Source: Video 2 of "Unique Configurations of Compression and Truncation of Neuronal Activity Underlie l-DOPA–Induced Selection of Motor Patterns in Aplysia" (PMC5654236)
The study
The authors apply L-DOPA, the dopamine precursor, to isolated buccal ganglia of the sea slug Aplysia californica and record many neurons of the feeding circuit at once with an absorbance voltage-sensitive dye (RH-155), together with extracellular nerve recordings of fictive feeding.

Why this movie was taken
To show single-neuron spiking alongside motor output about 15 min after treatment. Three segments, titled on screen, come from separate preparations: vehicle, low (40 µM) and high (250 µM) L-DOPA; neuron numbers do not match across segments. Left: grey image of the caudal ganglion surface, 12 numbered neurons; a neuron's outlined region is highlighted when it is active (a tone also plays). Right: nerve traces Rn (closure correlate), n1 (active in protraction) and n2, n3, above a raster with one row per neuron and one tick per detected spike. Labels name the motor pattern, classified by how much Rn activity overlaps retraction. Imaging 2.5 kHz; the matching figure shows 40-s segments. Raster time bar 5 s; image bar probably 100 µm (from the matching figure).

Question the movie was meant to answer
How does the firing of individual neurons relate in time to the motor patterns under each treatment?

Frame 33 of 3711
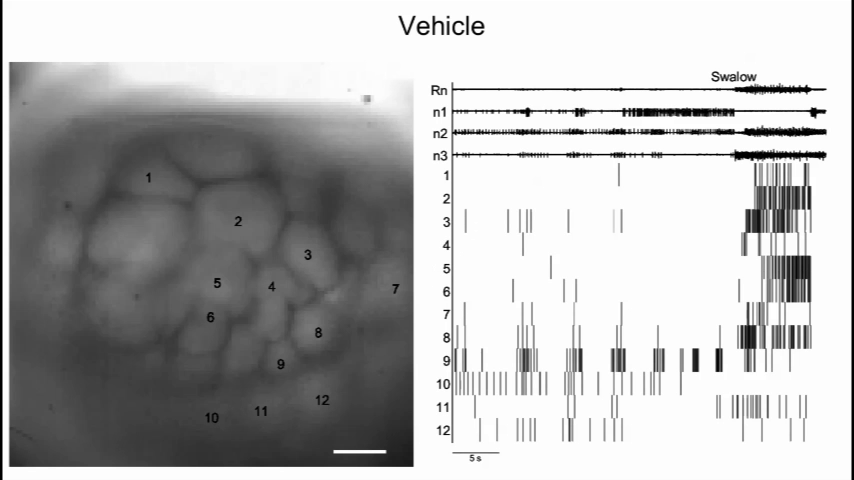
The buccal ganglion holds the central pattern generator and motor neurons that move the slug's food-grasping radula; isolated from muscle, it can still produce fictive feeding. Protraction pushes the radula out and retraction pulls it back, and the timing of closure sets the function: closure during retraction draws food in, whereas closure during protraction expels material. Dopamine is known from other work to modulate this circuit, so adding its precursor, L-DOPA, probes how raised dopaminergic drive changes which neurons fire and when. RH-155 reports membrane voltage, letting many somata be read at once.

No neuron is highlighted yet, but the full vehicle record is already plotted. The ganglion spends nearly half of it between patterns, with sparse spiking and small bursts in n1 and n3 every several seconds, several shared with neuron 9. It then commits to one pattern: n1 fires for roughly 12 s of protraction and stops abruptly, Rn and n3 start at once, and n2 follows about 1 s later. Rn fires for about 8 s, so closure falls in retraction, matching the swallow label. Neurons 3, 4 and 8 are recruited early in retraction, and 1, 2, 5 and 6 mostly later, which suggests different roles within one phase. Neuron 10 is silent in retraction but already stopped about 6 s before it, so inhibition or lost excitation during protraction is the likelier cause.

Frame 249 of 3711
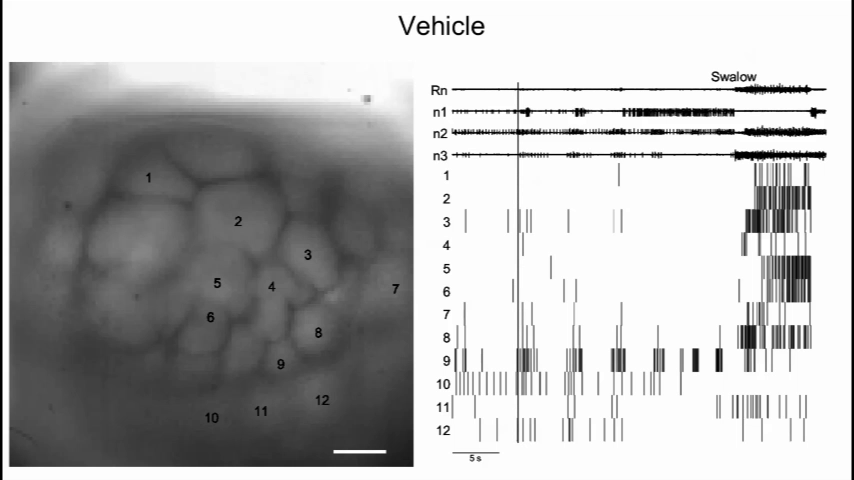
The ganglion is idling between motor patterns. Over about 7 s of playback, the feeding neurons fire sparsely, with no sustained protraction or closure output: n1 carries only small spikes and Rn stays nearly flat. Neurons 7, 12 and 3 light up in turn, and each matches a lone tick in its row, so these are single spikes and not recruitment.

Within this quiet there is some order. Neuron 9 fires two short clusters in the first 1.5 s, joined by one spike each in 3 and 7 and two in 8, then nearly stops. That coincidence suggests a shared excitatory input strong enough to burst 9 but barely bring the others to threshold. Neuron 10 instead fires steadily, slowing from roughly two or three spikes per second to about one or two, perhaps from intrinsic pacemaking or tonic drive. The interval ends as neuron 9 begins another burst.

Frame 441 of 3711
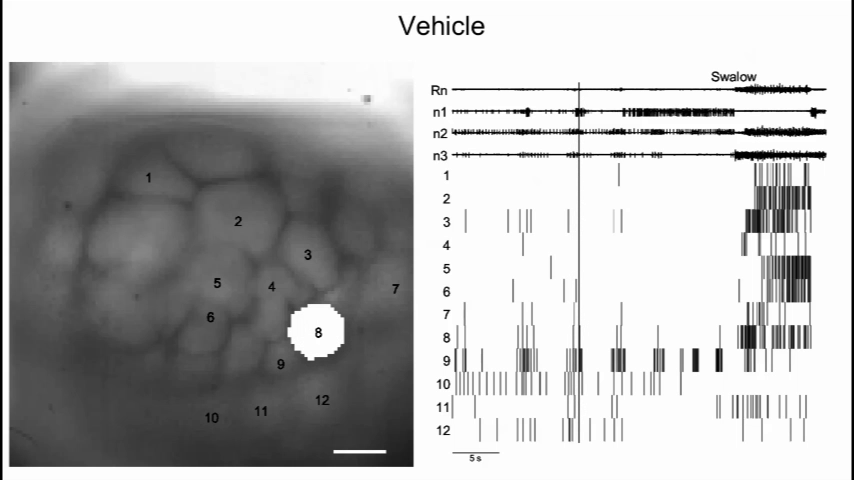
The ganglion is still between motor patterns, but a shared excitatory event now sweeps through part of the network twice, about 5 s apart. In each, neuron 9 bursts for roughly 2 s while neurons 3, 7, 8, 10 and 12 add a few spikes, and n1 gives a brief burst, midway through the first event and in the later half of the second. Neurons 10 and 12 are active together early in the second event, with 11 adding two spikes and 8 following as n1 fires. Between events almost everything stops, apart from a single spike in neuron 5 and a few in 10.

This supports common input, probably from a periodically active interneuron or electrically coupled group, although one of these cells could itself be driving the others. Rn stays nearly flat and n1 soon quiets, so the excitation does not engage the full feeding pattern.

Neuron 10 clusters within both events and pauses for about 2 s between them, which weakens my earlier reading of steady intrinsic pacemaking; shared input must shape its firing too.

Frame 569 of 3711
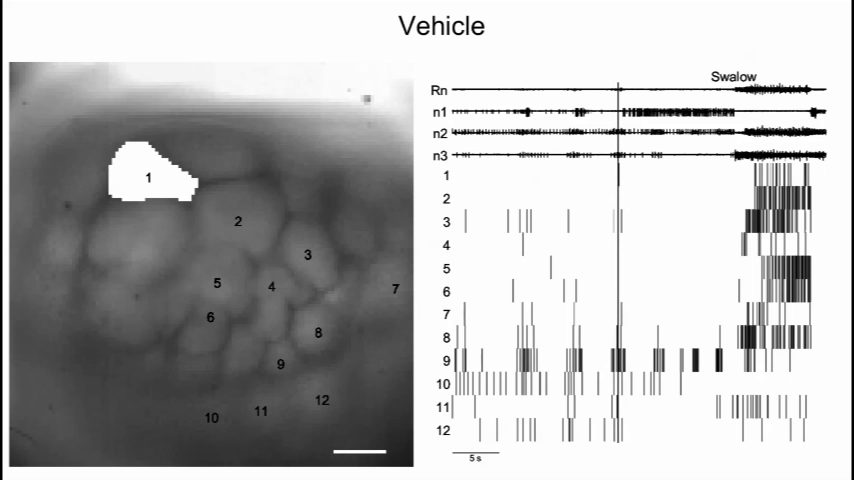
The ganglion passes through about 3 s of near silence and then receives a third shared excitatory event, this one at the threshold of a full motor pattern. In the quiet, neuron 9's burst ends and only 10 and 12 add isolated spikes. Neuron 9 then bursts again, about 5 s after the previous event, joined by spikes in 3, 8, 10, 11 and 12. Neuron 1 now lights up for its only spike before retraction, so the input reaches a cell that the earlier events left silent.

The plotted record shows n1 starting its sustained protraction discharge within about a second of this moment, where it previously gave only brief bursts. The repeated events may therefore be failed starts, with this one pushing the protraction circuit past threshold. In *Aplysia*, protraction is known to involve regenerative, plateau-like depolarization in neurons such as B31/B32, which could explain the all-or-none step. One coincidence cannot establish that the event is the trigger.

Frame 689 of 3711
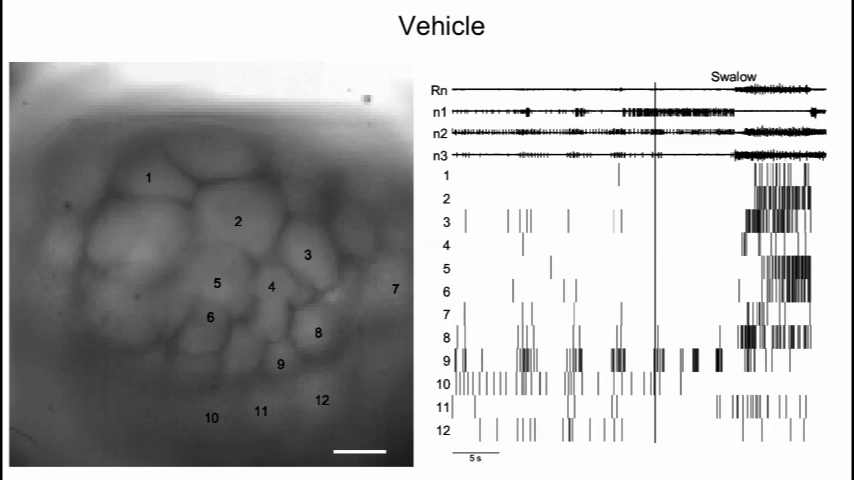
The ganglion has committed to protraction. n1 takes up sustained firing about half a second into this interval, starting with separate bursts of spikes and becoming nearly continuous, while Rn stays almost flat, so closure is still withheld. Almost none of the numbered cells take part: neuron 9's burst ends just as n1 takes over, and for the next 3 s only neuron 10 fires a few spikes. The units behind n1's discharge are therefore probably not among these twelve, many of which fire mainly in retraction. Their silence could reflect inhibition from the protraction circuit or simply a lack of drive; spikes alone cannot tell.

After about 4 s neuron 9 begins another burst, with 10 firing just before it and small activity in n2 and n3. Its rhythm thus carries on into protraction, but 3, 7, 11 and 12 no longer join, as if their responses were being suppressed. That persistence makes the previous burst less special, weakening the idea that it alone triggered the pattern.

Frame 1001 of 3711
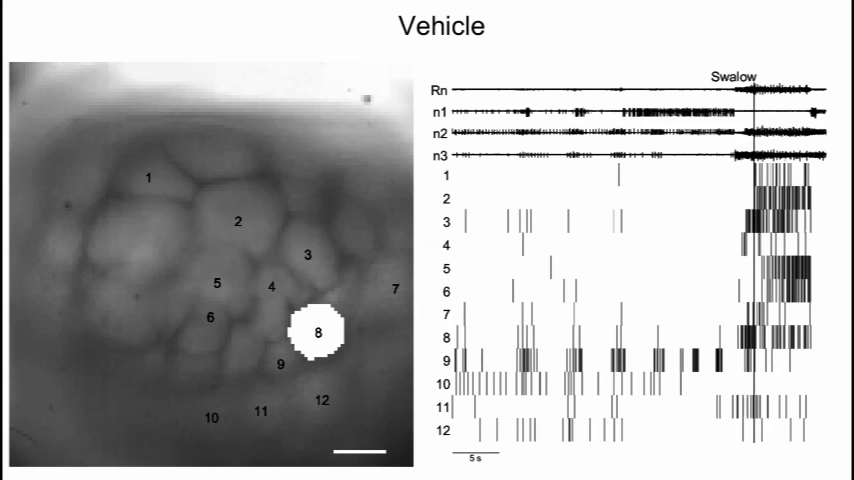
The network switches from protraction to retraction, and closure starts with it. n1 fires for another 8 s or so, then stops abruptly as Rn and n3 begin, while n2 falls almost quiet and joins about 1 s later. In *Aplysia*, B64 is known to trigger retraction, and reciprocal synapses between the protraction and retraction circuits keep the phases in strict succession [PMC3405415]; a similar switch probably acts here.

Recruitment is staggered over the next 2 s. Neuron 11 fires on both sides of the switch. Neuron 8, now highlighted, spikes within half a second and fires densely by about 0.7 s, followed by a brief burst in 4 and then, as n2 joins, by 9, 3 and 7. Neurons 1 and 2 have yet to start, as has sustained firing in 5 and 6. Differences in synaptic input or threshold could set this order.

Some cells anticipate the switch. Neuron 9's bursts, about 5 s apart before, now come 1.3 to 3 s apart. The last two are short and dense, although a weak pair of spikes before them breaks any smooth trend. The final burst, ending a little over 1 s before n1 stops, coincides with spikes in 8 and 11. Suppression of 11 therefore does not last throughout protraction, and excitation may be building before the switch. Neuron 10 gives its last spikes about 6 s before n1 stops and then stays silent.

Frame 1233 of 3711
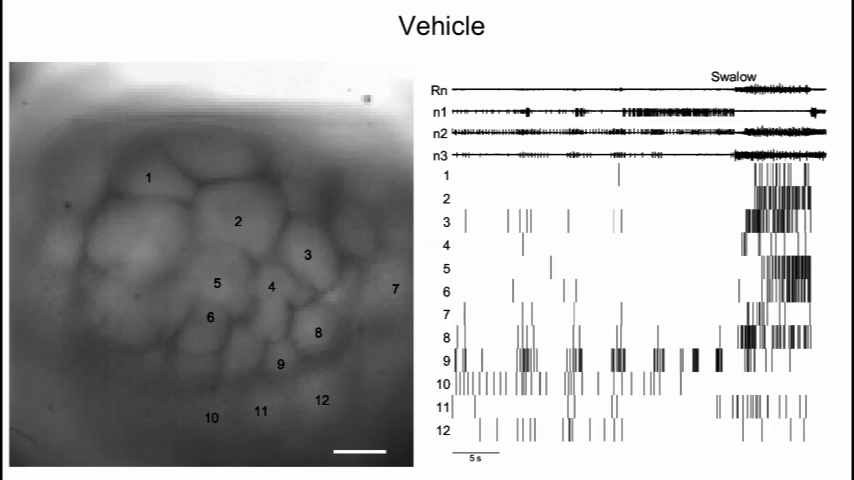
The network carries closure through the rest of retraction and then shuts closure and the recorded cells down within a fraction of a second. Recruitment keeps shifting: neuron 2 fires densely throughout, 1 and 3 light together midway, and 5 and 6 build to nearly continuous firing late, with 5 lit near the end. Neuron 3 thins out meanwhile and 7 nearly stops, so retraction is a sequence of changing ensembles, perhaps grading grip and pull force. Neuron 9 gives only scattered spikes and 10 none, consistent with inhibition or lost drive.

The ending is much sharper than the start. Dense firing in 2, 5, 6 and 8 ends together as Rn falls, which suggests loss of a shared drive or common inhibition rather than each cell tiring separately. n3 and, somewhat more weakly, n2 nevertheless fire on to the end of the record, so other motor units outlast closure and the whole pattern does not stop at once. n1 bursts for well over half a second as Rn falls, possibly as rebound from retraction-phase inhibition. Neuron 9 does not join, unlike in the earlier n1 bursts, so this one probably has a different source. The vehicle record ends before any new pattern.

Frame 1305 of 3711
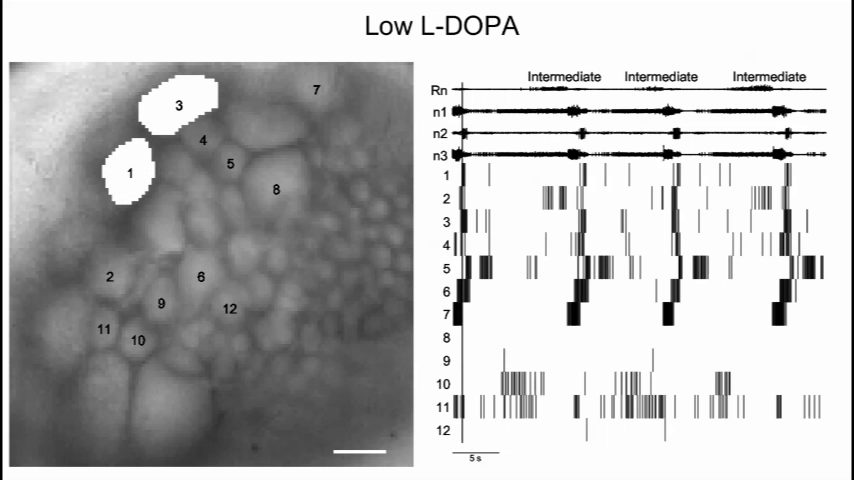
A different ganglion, in low L-DOPA, now cycles rapidly through feeding patterns, where the vehicle one produced a single pattern after long idling. The plotted record shows three patterns about 10 to 12 s apart, opening with what looks like the end of an earlier one. Added dopamine made from L-DOPA may hold the pattern generator nearer threshold, but two preparations cannot prove a drug effect. All three are labelled intermediate: Rn rises during a long low-amplitude discharge in n1 and n3 and drops to a weak level once their brief, strong bursts begin, so closure is no longer confined to retraction and probably falls largely in protraction.

Playback has covered only the first second, yet activity already passes between cells. Neurons 7 and 11 fire first with a little from 4, 6 joins within half a second, 2 and 3 follow while 7 still fires, and 1 and 3 are active as 7 stops and n2 bursts. In the raster, 6 outlasts 7, and 5 follows late. A similar relay recurs each cycle, with 10 and 11 filling much of the interval between, which suggests ordered synaptic drive. Neuron 8 stays silent.

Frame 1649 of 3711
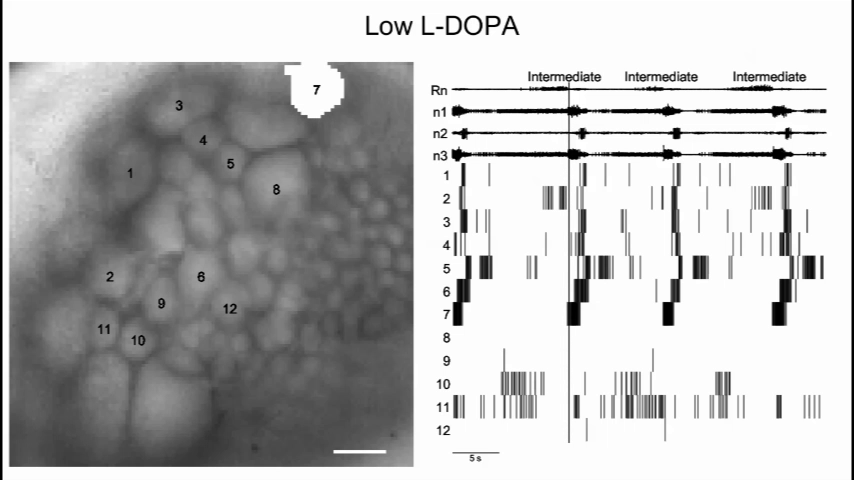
The network finishes one pattern and rebuilds the next over about 12 s, with closure drive starting well before the strong discharge. Neurons 1, 3 and 4 stop within about half a second and 6 soon after; neuron 5 stops too, then fires a second burst about 1 s later, perhaps rebound or a return-phase role. n1 and n3 then take up sustained low-amplitude firing, probably protraction, and neurons 10 and 11 become active with it. They therefore seem to belong to the build-up, and do not simply fill the interval as I implied.

As 10 thins out, Rn rises and neuron 2 fires two clusters, lighting during both. Across the three plotted cycles, 2 fires less when Rn is weaker, so it may be a closure motor neuron or share its drive. Neuron 2 and Rn subside just as 7 lights up and strong n1 and n3 bursts begin, suggesting a sharp handover. The vehicle's label was centred on the end of protraction; if these labels are placed the same way, retraction starts close to the strong discharge and most of Rn's firing falls in protraction, with only a weak remainder after it.

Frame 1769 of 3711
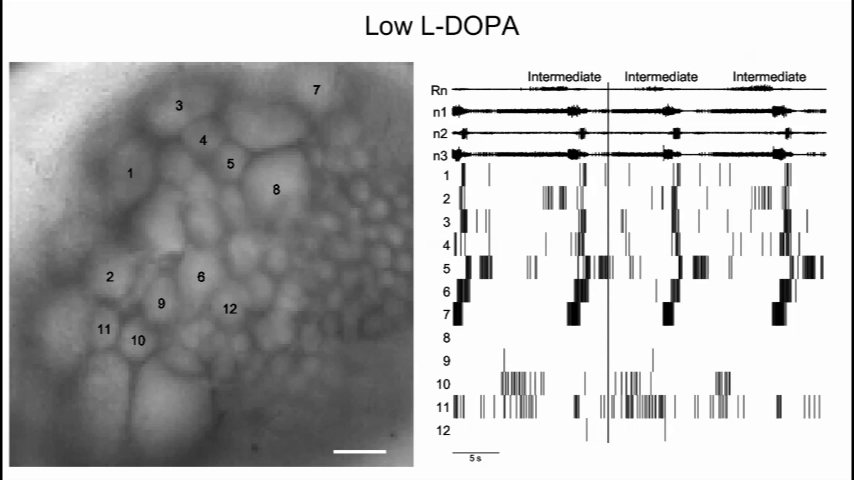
The network hands its strong discharge from cell to cell and shuts it down in about 2 s, then enters a short pause before the next build-up. Neuron 7 fires densely for little over a second, and 11, 6 and 4 join while it is still active. As 7 stops, n2 bursts and 6 continues alongside clusters in 1, 2, 3 and 4, so drive moves to a second ensemble. The order of 7, then 6, then 1 to 3 appears in the other plotted cycles too, arguing for fixed synaptic or threshold differences over chance; 4 is looser, starting with 6 here but later in some cycles.

Most cells then fall silent almost together, probably through loss of shared drive or common inhibition. Neuron 5 is the exception: it stops last, then bursts again after about 1 s while n1 and n3 carry only patchy small spikes. This repeats the earlier delayed burst, consistent with rebound or a separate between-phase input.

Neuron 2 also bursts with n2 while Rn is low, which weakens my suggestion that it simply follows closure drive.

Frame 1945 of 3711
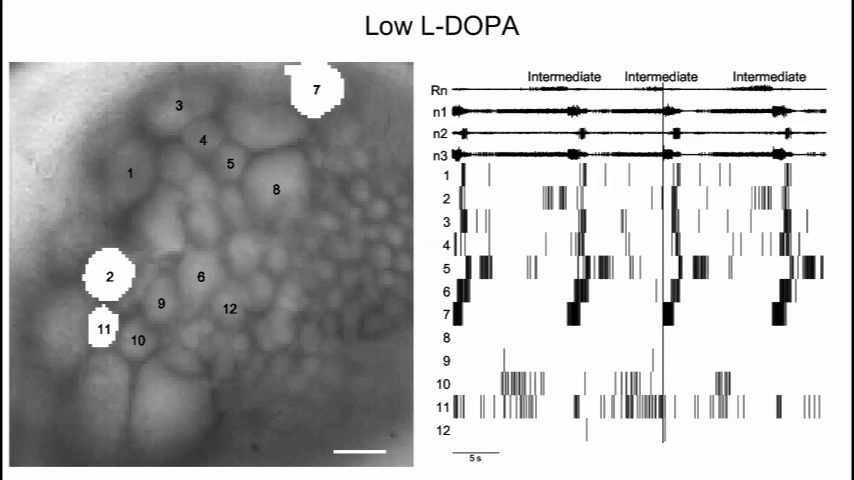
The network rebuilds protraction-like drive over about 6 s and reaches the next strong discharge, this time with little closure activity first. Neuron 5's delayed burst ends just as n1 and n3 resume sustained low-amplitude firing, and neuron 10 fires in clusters through the first half of the build-up. Neuron 3 adds a brief cluster, with a few spikes in 1, 4 and 5.

Neuron 11 behaves differently from the last cycle: it fires densely through the second half and is still active as 7 lights up and the strong n1 and n3 bursts begin. It therefore isn't confined to the early build-up with 10, and its drive seems to vary between cycles. Neuron 2 is lit at the handover but gives only about two spikes, while Rn rises only weakly. That again links 2's pre-burst firing to closure drive, even though it has another source of excitation later. Since 7 still starts on cue, the strong discharge evidently doesn't depend on dense firing in 2.

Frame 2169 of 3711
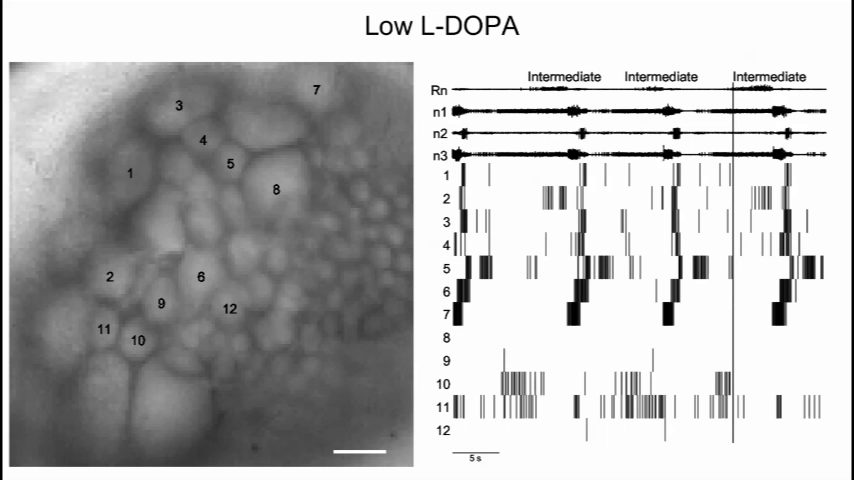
The network completes its discharge relay in about 2 s, pauses, and starts another protraction-like build-up. Neuron 7 fires densely for just over a second. Neuron 6 takes over, and as 7 stops, 1, 2, 3 and 4 burst with n2. Weak closure beforehand therefore didn't alter the order of this sequence, so the core relay is probably stereotyped once triggered. Neuron 11 does differ: last cycle it burst alongside 7, but after firing through this build-up it stops as the strong discharge starts and adds only one spike.

Neuron 5 again stops, then fires a delayed burst about 1 s later. It ends just before n1 and n3 resume sustained low-amplitude firing, consistent with rebound or a between-pattern role that the new build-up cuts off.

Neuron 10 then becomes active, with a coincident spike in 1, but stops after about 2 s, around the time Rn begins to rise. Its dense firing also ended near Rn's onset in the two earlier cycles, suggesting closure drive and neuron 10 are opposed, perhaps through shared inhibition. Neuron 11 clusters with 10 for about a second, so both again belong to the early build-up.

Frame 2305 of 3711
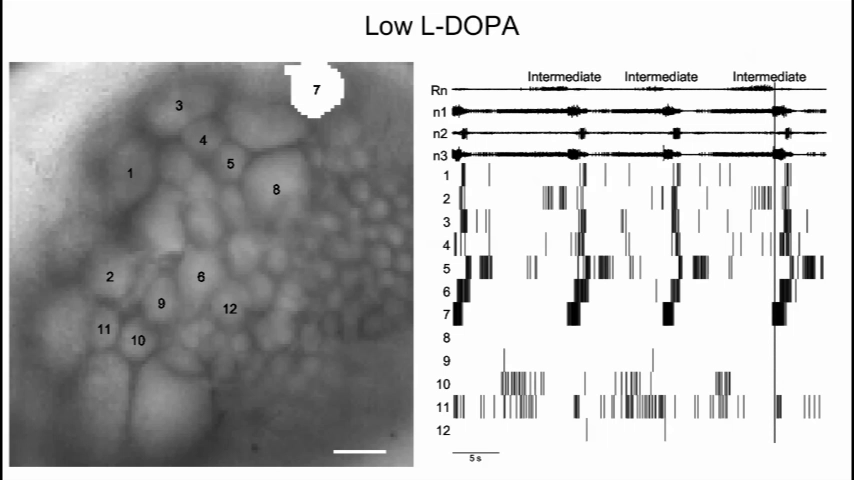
The network completes its build-up over about 4.5 s and triggers the strong discharge again, this time with vigorous closure drive beforehand. Rn climbs soon after neuron 10 goes quiet and stays active almost to the handover, while n1 and n3 continue their low-amplitude firing. Neuron 2 joins roughly 2 s after Rn's onset and fires densely, as in the first cycle, then stops as 7 lights up and the strong n1 and n3 bursts begin. Because it starts late, neuron 2 cannot initiate closure output, though it may reinforce it or share a slowly growing drive.

Neuron 11 now gives only a couple of early spikes. Across the three cycles, its late build-up firing is dense when Rn is weak and sparse when Rn is strong, so closure drive may be opposed to 11 as well as 10. Neuron 7 starts in either case, suggesting that the trigger for the discharge is separate from how much closure precedes it.

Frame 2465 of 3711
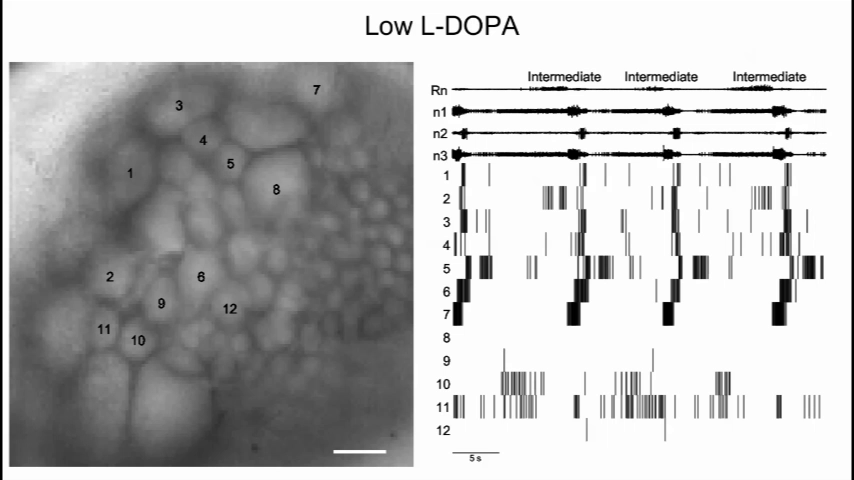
The network runs its discharge relay a fourth time, then rests, and the low-dose record ends before another full build-up. Neuron 11 again bursts with 7, as it did not in the cycle with weak closure, and neurons 4 and 6 light up while 7 is still active. As 7 stops, n2 bursts with 1, 2, 3 and 4, and nearly all these cells fall silent within about 2 s of the start. Vigorous closure drive came first this time and weak drive last time, yet 7, then 6, then 1 to 3 fire in the same order. The core relay therefore seems insensitive to preceding closure, as expected if one trigger sets off a fixed sequence, while 11 is not.

Neuron 5 again pauses and fires its delayed burst, lasting about 1.5 s as before, then adds a short second cluster about half a second later. Small n1 and n3 spikes return during the burst, as in earlier cycles, so 5 may share a weak drive that revives between patterns; rebound remains possible. Neuron 11 then adds only sparse spikes.

Neuron 8 never fires in this segment, and 9 and 12 barely do, so the rapid cycling recruits neurons selectively and is not general excitation.

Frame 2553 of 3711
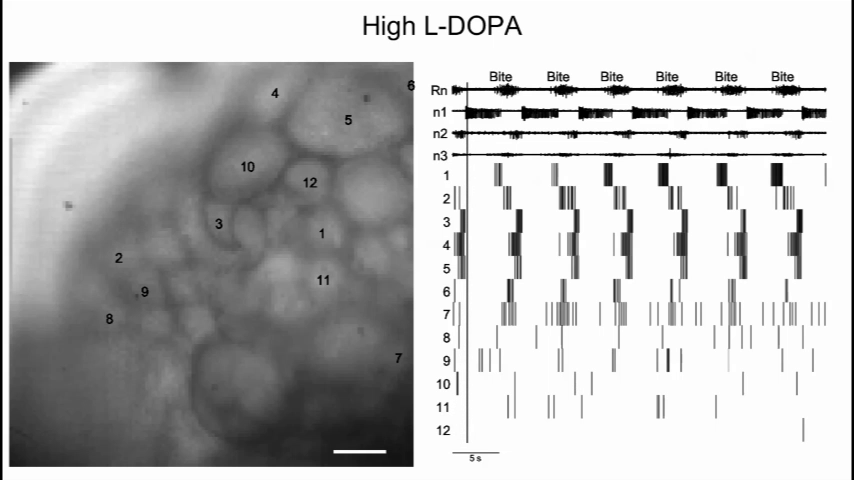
A third ganglion, in high L-DOPA, now ends one feeding pattern and starts the next without a pause. Over the first 1.5 s or so, neurons 3, 4 and 5 fire densely with n2, joined by spikes in 7 and a few others, with 7 and then 5 lighting. They stop together as n1 begins protraction, suggesting that the protraction circuit inhibits retraction cells or that their drive collapses.

The plotted record shows six bites about 6 s apart, with roughly 4 s of protraction and only 2 s of retraction. Rn begins near the end of n1 firing and runs mainly through retraction, so closure is ingestive in timing. Neuron 1 fires late in protraction, 2 and 6 follow around the switch, and 3, 4 and 5 finish the cycle. Neurons 8 to 12 fire only sparsely.

Dopamine made from the L-DOPA may speed re-entry into protraction, perhaps through regenerative pacemaker-like drive. Phases are shorter than in the vehicle pattern too, but these are different preparations.

